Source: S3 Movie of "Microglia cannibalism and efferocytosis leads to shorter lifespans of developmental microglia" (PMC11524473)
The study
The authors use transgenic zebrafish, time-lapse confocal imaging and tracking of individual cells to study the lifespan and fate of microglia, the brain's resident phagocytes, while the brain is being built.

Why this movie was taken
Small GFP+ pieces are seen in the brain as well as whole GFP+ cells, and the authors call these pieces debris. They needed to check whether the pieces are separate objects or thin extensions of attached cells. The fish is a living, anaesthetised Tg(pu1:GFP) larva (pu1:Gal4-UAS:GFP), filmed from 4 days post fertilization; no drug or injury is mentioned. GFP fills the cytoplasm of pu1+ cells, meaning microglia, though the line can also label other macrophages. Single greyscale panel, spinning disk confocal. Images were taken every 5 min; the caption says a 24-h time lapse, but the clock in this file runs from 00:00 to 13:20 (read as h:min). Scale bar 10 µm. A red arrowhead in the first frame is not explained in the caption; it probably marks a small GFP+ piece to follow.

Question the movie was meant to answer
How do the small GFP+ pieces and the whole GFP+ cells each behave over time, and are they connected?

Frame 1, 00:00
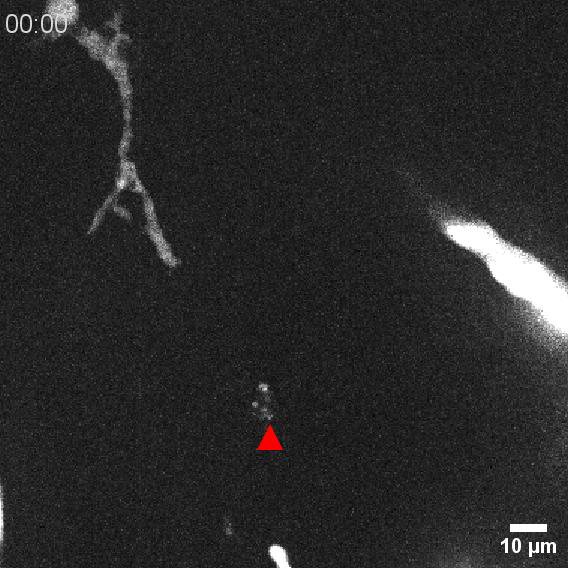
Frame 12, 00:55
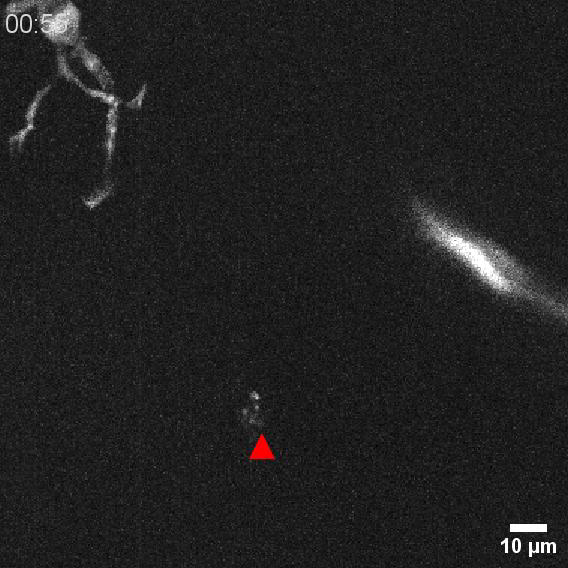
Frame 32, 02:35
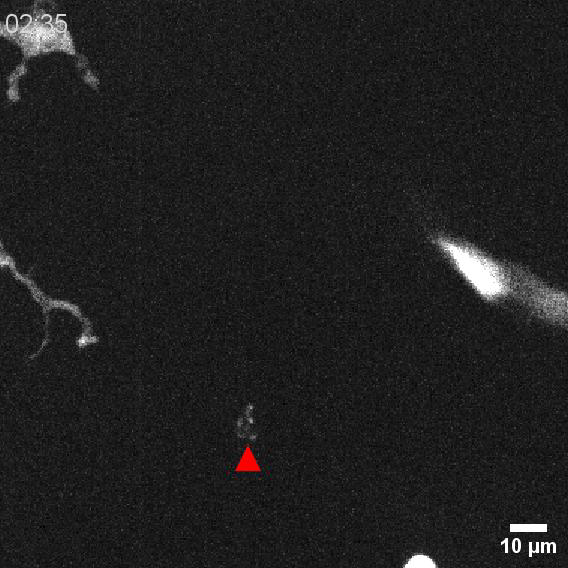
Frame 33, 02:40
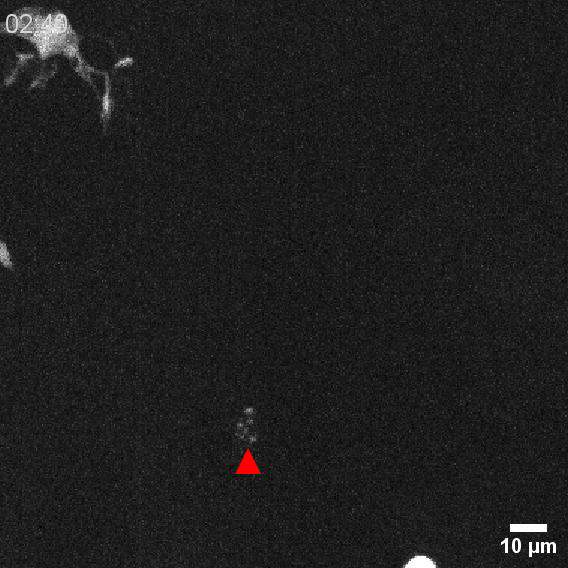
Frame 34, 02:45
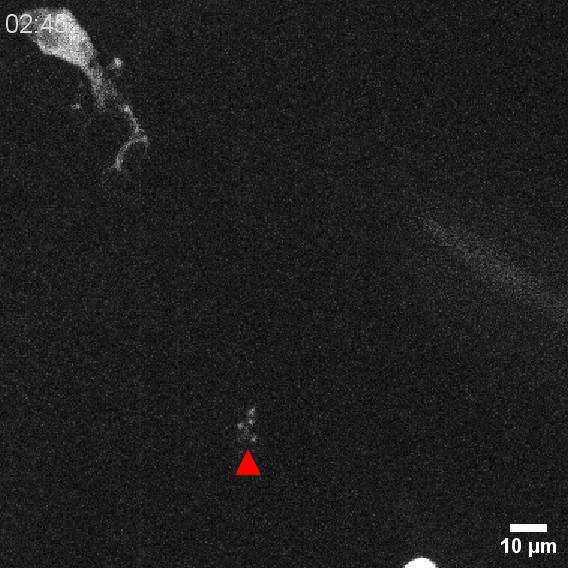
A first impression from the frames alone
Separate puncta stay together in one cell-sized envelope at nearly constant brightness for about 3.5 h, as if held inside an unlabelled container. Seen: several 1–2 µm puncta remain within roughly 10 µm, rearrange slightly and drift together by about 9 µm without dispersing or clearly dimming. A weak haze sometimes lies between them. Known: GFP loses fluorescence in acidic compartments, and loose fragments could spread apart. Inference: the puncta may be held in a GFP-negative cell that has not acidified them, in a corpse with a leaky or dim envelope, or in extracellular matrix. If another cell type held them first, the later GFP+ process would be taking material from, or together with, that cell.

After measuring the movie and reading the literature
Dead microglia fragments stay put until cleared
A small cluster of glowing specks in a fish larva's brain keeps its shape for over three hours while drifting as one unit, but in a companion movie three separate remnants of one microglial cell filmed dying stay just as still, so a hidden cell holding the specks is not needed, though it is not ruled out.

What holds this cluster together cannot be tested directly here: there is one channel, no membrane or pH label, and the death that made it was not filmed. What can be tested is whether a container is needed.

Seen: before a microglial process arrives, the marked object in S3 is one cluster of 5–6 spots. The four tracked spots all travel 7–9 µm the same way in 3.7 h. One spot shifts by about 1 µm relative to the rest; otherwise their arrangement is kept, with residuals of 0.2–0.7 µm after a rigid fit. Summed brightness falls by 14%, mostly in the first half hour, while single spots rise or fall. A weak haze lies at the lower left. No outline is seen, and an unlabelled one could not be. The movement and near-constant sum are therefore sound; the envelope is not an observation.

The interpretation assumes that loose fragments would spread. In S1, one microglia is seen to die: within two frames it loses about three quarters of its GFP and leaves bright spots in haze, with beads stranded where its processes were. Three of three measured pieces, 18–27 µm apart, change relative position by only 0.2–0.9 µm in 1.5 h while all drifting about 5 µm; the S3 cluster over equal spans changes by a median 0.48 µm. In this one death, then, remains far apart stay in formation. Whether tissue packing or dim collapsed processes hold them is not separated. A microglia later reaches the S1 corpse; in S3 a process covers the cluster, which is then lost to view within it.

Against this reading, the S1 corpse as a whole dims faster (-38% in 1.7 h) and has more haze. An older corpse in S3 would explain both, but that is inference.

Most likely the cluster is a residual microglial corpse (about 75%). The source paper already calls such debris stationary and separate, and looked for it encased in astroglia and sox10+ cells without detecting any. Astrocytes do engulf microglial debris in mouse, so an unlabelled holder remains possible, at about one in ten. New here is only the measurement of cohesion and brightness for one cluster, compared with one corpse of known origin.

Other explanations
1) Held inside an unlabelled phagocyte (radial astroglia, neural-crest cell or other), not acidified: about 13%. For: common drift, slow rearrangement of B, GFP kept for more than 3 h and slower dimming than the S1 corpse, little haze; astrocytes engulf microglial debris in mouse. Against: equal cohesion of S1 pieces 18–27 µm apart; the paper detected no debris encased in glast+ or sox10+ cells; a maturing phagosome should dim GFP. Not testable in one channel. In S1 too a non-GFP cell around each piece is not excluded.
2) Living low-GFP pu1+ cell, or a process tip out of the plane: about 5%. Against: no process movement and no continuous GFP link in 45 frames; a dimmer link is possible.
3) Autofluorescent granules of an unrelated cell: about 5%. For: single channel, origin not filmed. Against: resembles S1 remnants. Loss within the brighter microglial process in frames 46–49 does not prove uptake.
4) Imaging artefact: about 2%. Against: puncta move, are about 1.7 µm wide (also an upper limit set by blur), frames are not duplicates, nothing saturated.

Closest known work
PMC11524473 (opened): the source and the nearest. Same: stationary isolated microglial debris lost on microglial contact; astroglia and sox10+ cells examined as holders, none found. Left as new: only the measurement that puncta keep their formation and summed brightness, matched to one corpse of known origin.
PMC9592609 (opened, passages): in adult mouse, microglial debris is engulfed by astrocytes (C4b, LC3-associated phagocytosis). Same kind of holder as the reader proposes; differs in age, species, fixed tissue, and in finding almost no microglia-to-debris engulfment.
PMC7667883 (opened, passages): astrocytes surround and engulf microglial debris after ablation in mouse; differs in ablation and species.
PMC4553390 (abstract only): zebrafish spinal microglia engulf remnants of ablated neurons.

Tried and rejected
Envelope search by registered averages of frames 1–10, 11–20, 21–30, 31–42: no rim; cannot detect an unlabelled envelope. Sum-of-Gaussians fit for haze: 4–7% residual, partly misfit. Vessel as drift reference: too noisy. S1 track somaP2 jumped to another punctum and was discarded. The S1 right bead brightens to 108 in frames 71–72, probably as another cell's process arrives, so S1 was re-measured on frames 54–66 and 54–69: relative changes 0.26–0.44 and 0.25–0.76 µm. Step correlations between puncta (0.2–0.5) are limited by localisation error. Static-object screen of S6 and S7: uncalibrated, not counted.

